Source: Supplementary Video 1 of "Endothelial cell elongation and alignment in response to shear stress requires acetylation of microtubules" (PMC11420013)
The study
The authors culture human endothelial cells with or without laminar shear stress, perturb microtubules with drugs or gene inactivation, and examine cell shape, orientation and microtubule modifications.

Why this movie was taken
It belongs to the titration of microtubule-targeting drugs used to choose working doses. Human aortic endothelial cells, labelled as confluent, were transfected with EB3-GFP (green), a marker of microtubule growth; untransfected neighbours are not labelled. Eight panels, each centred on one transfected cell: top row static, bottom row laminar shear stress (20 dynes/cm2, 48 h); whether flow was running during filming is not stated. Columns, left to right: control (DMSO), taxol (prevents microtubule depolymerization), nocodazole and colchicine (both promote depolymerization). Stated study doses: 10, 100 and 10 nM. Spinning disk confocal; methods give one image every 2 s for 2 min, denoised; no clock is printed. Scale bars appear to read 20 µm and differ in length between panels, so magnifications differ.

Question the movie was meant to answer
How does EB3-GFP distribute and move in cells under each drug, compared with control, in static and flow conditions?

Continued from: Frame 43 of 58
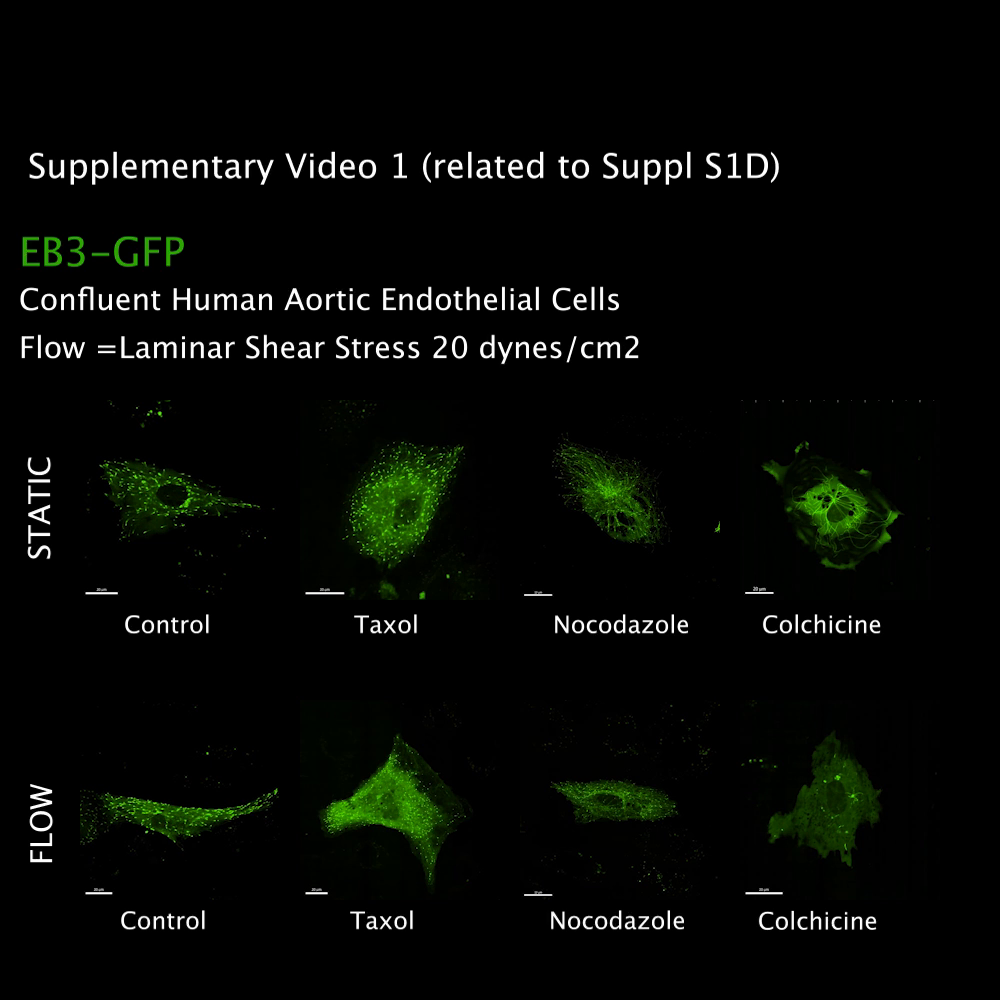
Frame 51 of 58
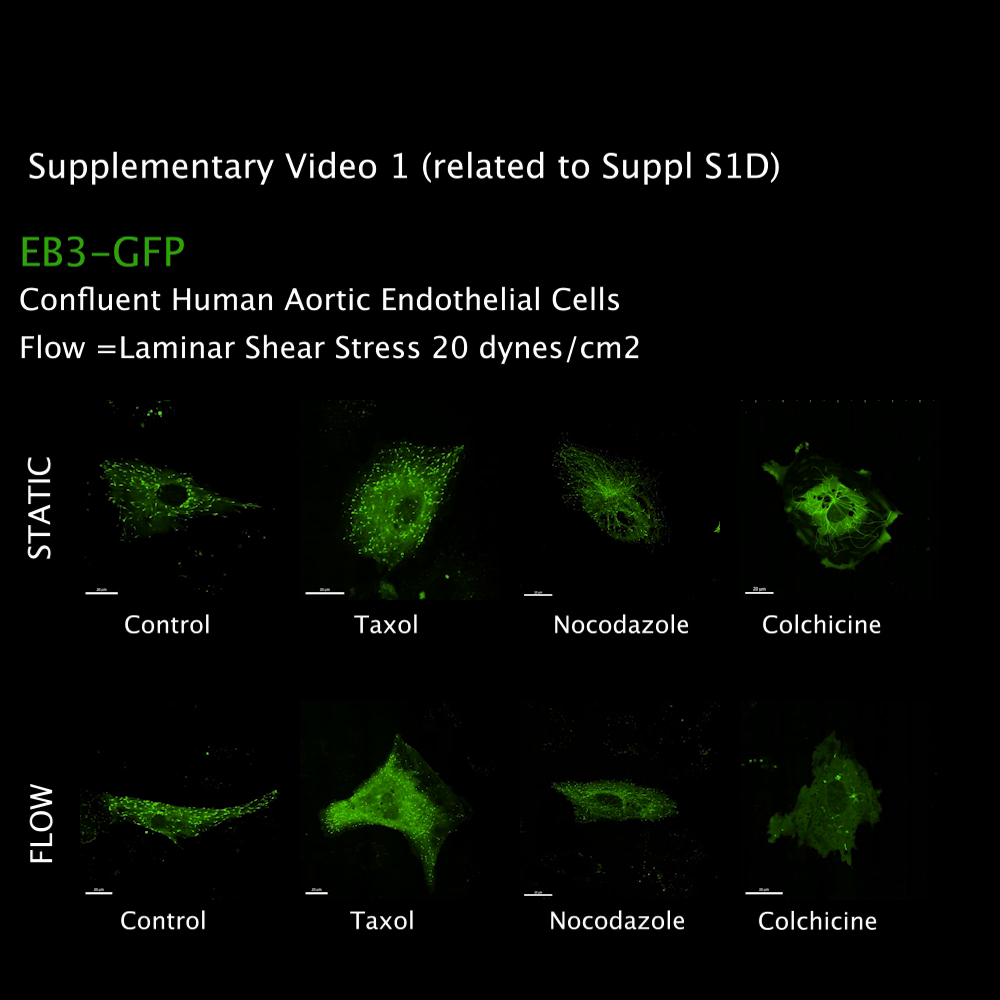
Comets keep growing outward in both control cells over about 16 s, if the 2 s interval holds. About two thirds of the dashes followed in the static control run straight at about 0.34 µm/s, nearly all away from the nucleus, and the sheared control's do the same at about 0.38 µm/s. The bright cluster beside the static control's nucleus stays in place with much the same structure while the dashes around it are replaced. It is therefore not a crowd of comets; it could be EB3 or autofluorescence on a perinuclear organelle.

Taxol at this dose still leaves many EB3-bound ends. About a third of those followed in the static cell creep straight at about 0.14 µm/s, mostly outward, and many near its pointed end lie along the cell axis, probably tracking microtubules that run into that tip.

The static nocodazole cell keeps its radial scaffold, with only a few dots inching along, but lattice, focus and dots dim together by about a tenth. Unchanged filament paths favour bleaching or focus, though slow loss of EB3 cannot be excluded. Static colchicine keeps its coated filaments with no visible shortening. The sheared colchicine cell's main spots stay fixed, without a comet stream.

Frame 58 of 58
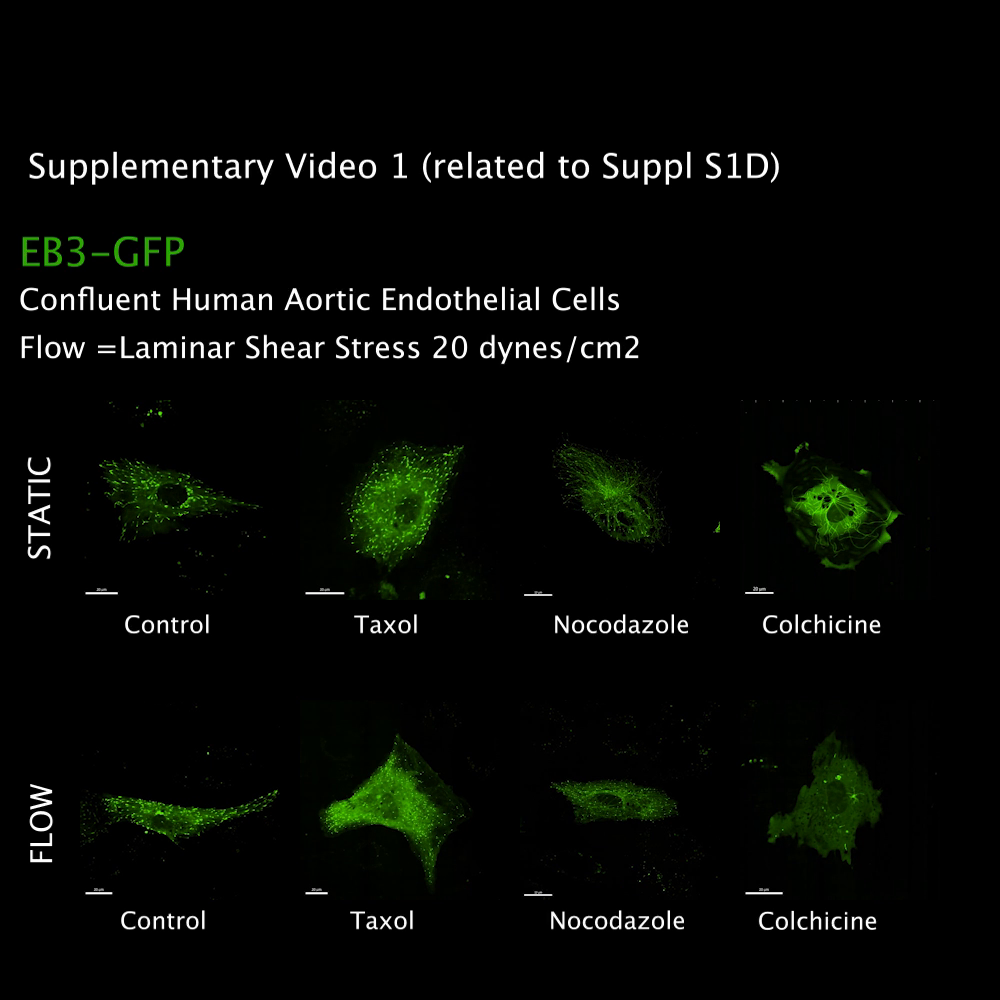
Plus ends are still growing outward in both control cells at the end of the movie. Over about 14 s, if the 2 s interval holds, their comets run at about 0.4 µm/s within steady outlines, with no loss in number. In both taxol cells about as many ends keep EB3 as before, but only a quarter to a third of those followed move straight, at about 0.13-0.16 µm/s, so the slowing persists and looks similar with and without shear.

Both static cells given depolymerising drugs keep their polymer. The nocodazole cell holds its radial array, though its EB3 signal is now about a third below its starting level, and most dots stay in place. The colchicine cell holds its coated filaments without visible shortening. These doses may therefore dampen plus-end dynamics more than they dismantle the array, though EB3 overexpression could also stabilise or coat microtubules. The sheared colchicine cell remains the poorest in comets, with only fixed spots, short fragments and rays. With one cell per condition and unequal magnification, these differences cannot be assigned to drug or shear alone.

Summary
Endothelial microtubules renew themselves at their plus ends, and EB3 marks those that are growing. Over 58 frames, about 2 min if the 2 s interval holds, EB3 comets in both control cells ran outward from near the nucleus, about two thirds or more of those followed on straight paths at 0.3-0.4 µm/s. Both taxol cells kept EB3 on many ends, but fewer moved straight and at only about 0.15 µm/s. The static nocodazole cell retained a radial array whose dots mostly stayed in place, while its signal slowly faded by about a third. The static colchicine cell retained long, EB3-coated filaments with no visible shortening. The sheared nocodazole cell stayed finely speckled with little travel, while the sheared colchicine cell showed fixed spots and fragments, one spot with short rays, and no comet stream.

The abrupt changes were not biological. Static colchicine dimmed from about 10 s, was dimmest near 38 s and then recovered, with its filament layout kept, so focus probably drifted. Sheared control, static nocodazole and static control blanked for one frame each, at about 54, 66 and 82 s, and then carried on without restarting. Single images out of order appeared in static colchicine (58 s), static control (62 s), static nocodazole (70 s) and sheared taxol (70 and 78 s).

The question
The movie answers this for these cells. EB3 distribution differs clearly (frames 1, 41 and 58): separate dashes in both controls, somewhat shorter marks in static taxol, puncta over haze in sheared taxol, filaments with dots in static nocodazole, fine speckles in sheared nocodazole, coated filaments in static colchicine, and sparse spots in sheared colchicine. Movement differs as well. Comets travel at about 0.37 µm/s in both the static and the sheared control, close to EB3 comets in another human line (0.33 µm/s, PMC8606533), and mostly outward, almost all tipward in the tapered ends. Taxol cuts this to about 0.15 µm/s in the minority of ends that move straight, with and without shear. Under nocodazole only about one mark in ten or fewer makes a straight run, slowly, and under colchicine essentially none does. Speeds depend on the stated interval and on 20 µm scale bars. With one cell per condition, differing expression and unequal magnification, drug and shear effects cannot be firmly separated.

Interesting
1. EB3 coats microtubule lattices in both static cells given depolymerising drugs. Surviving microtubules may be stabilised, or excess EB3 may coat and protect them. The coating is clear; its cause is uncertain. Compare cells matched for EB3-GFP level, with and without drug, and stain endogenous EB3, tubulin and acetylated tubulin.

2. The sheared colchicine cell has a fixed, rayed spot beside its nucleus from the first frame, plus other fixed spots and short curved fragments. The rayed one could be a centrosome retaining short microtubules, and the others EB3 aggregates, stable fragments or further nucleation sites. I am moderately confident about the first and unsure of the rest. Stain for gamma-tubulin, pericentrin and tubulin, then follow regrowth after washout.

3. The sheared colchicine cell is broad and ragged, whereas the sheared control and nocodazole cells are slender. Losing growing ends could prevent elongation, but the slender nocodazole cell also has few travelling ends, so retained polymer may matter more than growth. Chance variation or toxicity is also possible; confidence is low. Measure shape, polymer and comet speed in many cells across doses, before and after shear, with a viability marker.

